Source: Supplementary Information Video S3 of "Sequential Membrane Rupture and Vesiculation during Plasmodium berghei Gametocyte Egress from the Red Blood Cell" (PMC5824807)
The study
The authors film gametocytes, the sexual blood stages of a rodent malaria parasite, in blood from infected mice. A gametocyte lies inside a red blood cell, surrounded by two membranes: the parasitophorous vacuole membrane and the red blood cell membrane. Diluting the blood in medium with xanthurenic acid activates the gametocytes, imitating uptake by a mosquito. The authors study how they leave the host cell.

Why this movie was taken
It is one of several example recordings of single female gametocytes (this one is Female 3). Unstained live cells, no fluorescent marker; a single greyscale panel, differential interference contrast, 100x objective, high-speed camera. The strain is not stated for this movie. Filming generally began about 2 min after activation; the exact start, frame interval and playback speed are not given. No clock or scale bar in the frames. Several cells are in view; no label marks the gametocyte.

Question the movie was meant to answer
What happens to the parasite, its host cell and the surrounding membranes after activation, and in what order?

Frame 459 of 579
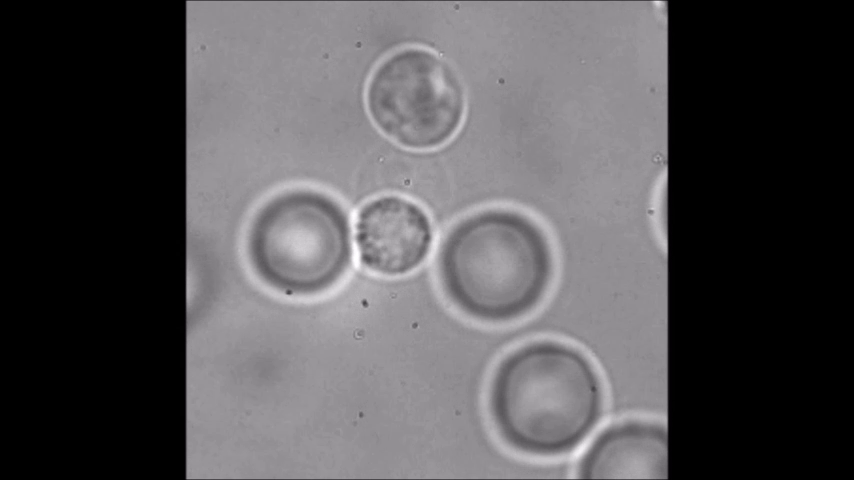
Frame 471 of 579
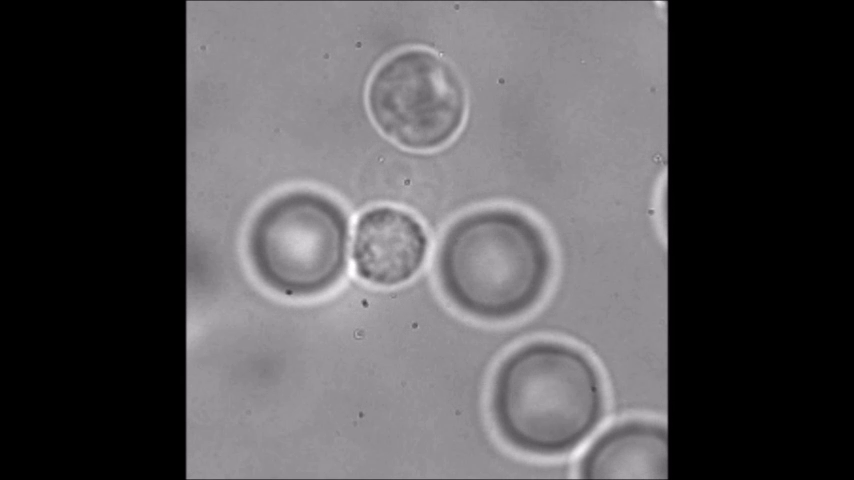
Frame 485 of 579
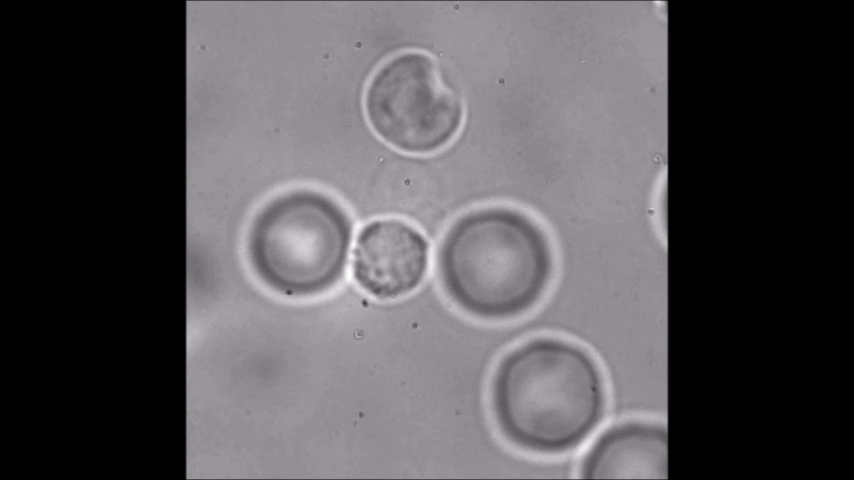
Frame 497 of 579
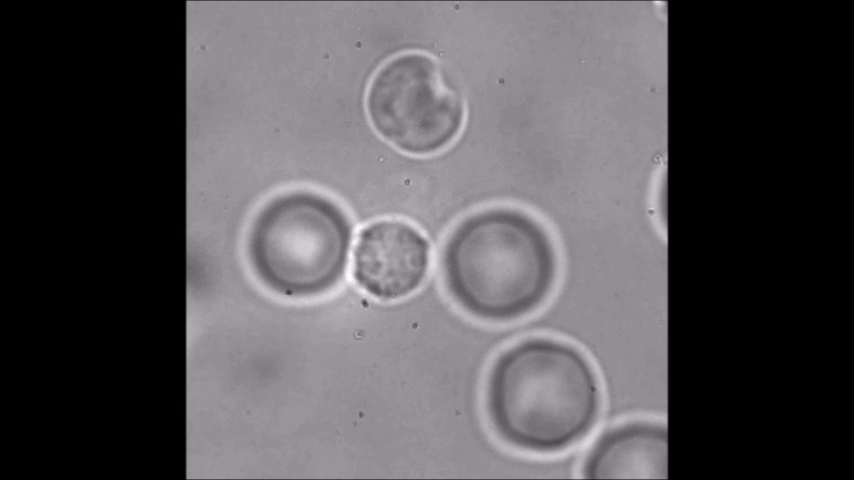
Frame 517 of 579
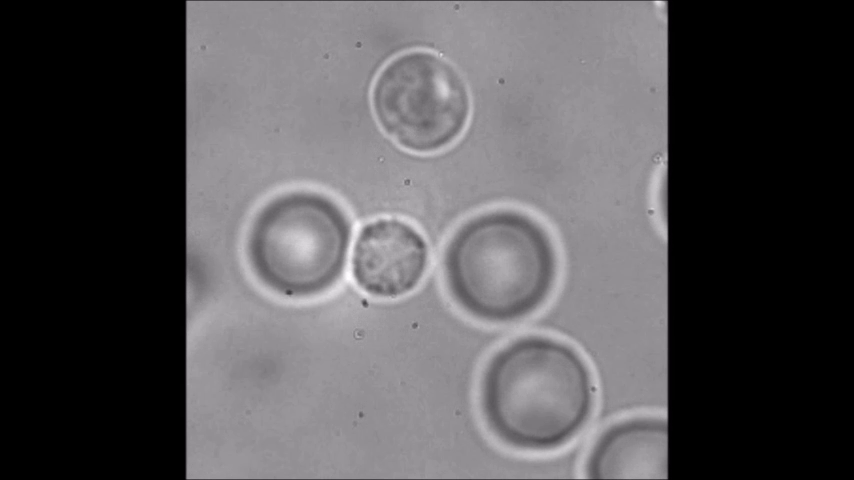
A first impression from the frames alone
A non-flagellated parasite leaves in a short burst as its host ghost contracts. Seen: after slow creep the parasite moves about a third of its diameter away from the dome, fastest around frames 469-477, then stops. The dome narrows over the same frames. Debris on the glass stays fixed and the red cell it touches hardly moves, so stage or bulk drift does not explain the motion. The parasite stays round, without a visible waist. Established: female gametes lack a flagellum. Inference: recoil of host membrane through a wide opening, or membrane rolling back off the parasite, could eject it passively. The reverse causality, with the ghost shrinking because the parasite has left, is also possible.

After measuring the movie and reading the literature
Female malaria gamete creeps, then darts out
In one filmed cell, a female malaria parasite creeps out of its swollen host red cell and then moves about 1.5 micrometres in roughly half a second, while most of the visible shrinking of the empty host membrane comes slightly after the dash; a second filmed cell shows a similar dash but with the membrane collapsing first.

What cannot be settled comes first. The membrane edge is not visible and nothing here changes membrane tension, so the cause of the dash is untested. The one available order test, whether ghost contraction leads the dash, gives opposite answers in two cells.

What is seen: in Female 3 (S3) the parasite sits beside a faint dome of swollen host membrane. It creeps away from about frame 445, then darts: half of a 25-pixel step by frame 472, 90% by 481. Over 14 frames it moves 17.4 px, against at most 4.9 px elsewhere in its track. Debris is still, the touching red cell moves about 1 px, and other cells stay within their usual wander. Snapshot times and scale in Fig. 1 imply 30 frames/s real time and about 17 px per micrometre, so the step is about 1.5 um with a peak near 3 um/s (scale is my estimate).

The dome narrows over the same frames, as the first reader said, but later on average. Two usable chords are widest at 462 and half-fallen at about 477 and 483, 5-11 frames after the parasite's midpoint. Two results blur this: narrowing has begun before the midpoint, and noisy circle fits lose about 4 px of radius during the creep. So an early contribution of contraction is not excluded, though most collapse follows the dash.

Female 2 (S2), the only other slide-out female shown in the paper, also creeps and then darts at about frames 276-290, with debris and the nearest red cell still. It leaves focus, a loose crenated cell nearby wandered several pixels, and no full-track null was run, so this repeat is weaker. By eye its ghost was already a crescent by frames 200-230, before the dash. Parasite and ghost then spring out and back together, which suggests, without showing, a remaining link. Female 1 and late Female 4 show no slide-out in sampled frames. The dash thus appears in 2 of 4 movies opened, and the S3 order in 1 of 2.

Passive sliding over a membrane edge remains my best guess for Female 3; release of a last attachment is the close rival and fits Female 2 better.

The paper already reports this route: Fig. 1k, Fig. 9B, and 'gently slid out' before buckling and vesiculation. It gives phase intervals but no exit speed. Membrane-driven ejection within about 400 ms is known for merozoites. What is left is a measured detail: the exit of Female 3 ends in a dash rather than a uniform glide. Two cells cannot establish a rule.

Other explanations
1. Release of a last attachment or tether (to ghost, neighbour or glass). For: S2 parasite and ghost spring out and back around frames 288-305; the S3 parasite drifts back 7 px; it touches the left red cell. Against: no tether seen. About 0.27.
2. Whole-dome contraction squeezes the parasite out. For: overlap in time in S3 and about 4 px of fitted-radius loss before the dash. Against: both usable chords are widest at 462 and half-fallen only at 477-483, against 472 for the parasite; in S2 the ghost had collapsed long before the dash. About 0.17.
3. Ghost shrinks because the parasite has left (reverse causality). Explains most of the S3 dome record but not the dash, and not S2. Can coexist with the best explanation.
4. Drift, flow or focus. Stage drift excluded in S3 and S2 by debris. In S2 a loose crenated cell wandered up to about 8 px and the parasite left focus, so local flow or lift-off from the glass is not fully excluded there. About 0.06.
5. Active motility: no shape change seen; the paper calls females non-motile. About 0.03.
6. Thermal motion: the S3 dash is 3.5 times the largest 14-frame displacement elsewhere. About 0.02.

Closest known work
PMC5824807 (source, opened): nearest. Same cells, same slide-out route, and exit before buckling and vesiculation is already stated. Left as new: the speed record and the relative timing in S3.

PMC4233320 (Tiffert and Lew 2014, passages opened): summarises Abkarian and colleagues' high-speed work, in which the P. falciparum host membrane curls, buckles, everts and vesiculates within about 400 ms at 37 C, buckling aiding merozoite ejection. Same: sub-second, membrane-driven ejection. Differs: asexual merozoites.

PMC4194377 and PMC6148197: seen as search abstracts only, not opened. The primary Abkarian papers did not come up in the searches and were not read, so a published speed could have been missed.

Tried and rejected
- Dynamic-programming edge tracing locked onto internal vesicles and debris; replaced by a local ridge follower.
- The y174-178 chord loses the left edge after about frame 478; not used.
- Circle fits failed at 454, 475, 481, 493 and before 427; trends only.
- First S2 crop was on the wrong cell; redone in a check.
- The fixed S2 template lost the parasite after about 280; replaced by a frame-updated template, which can accumulate drift.
- S2 ghost collapse was judged by eye from frames and a kymograph, not measured as a width.
- Small shifts of the right and top cells in S3 during the burst are within their usual wander; not claimed.
- Male movies were not opened, since flagella confound the test.

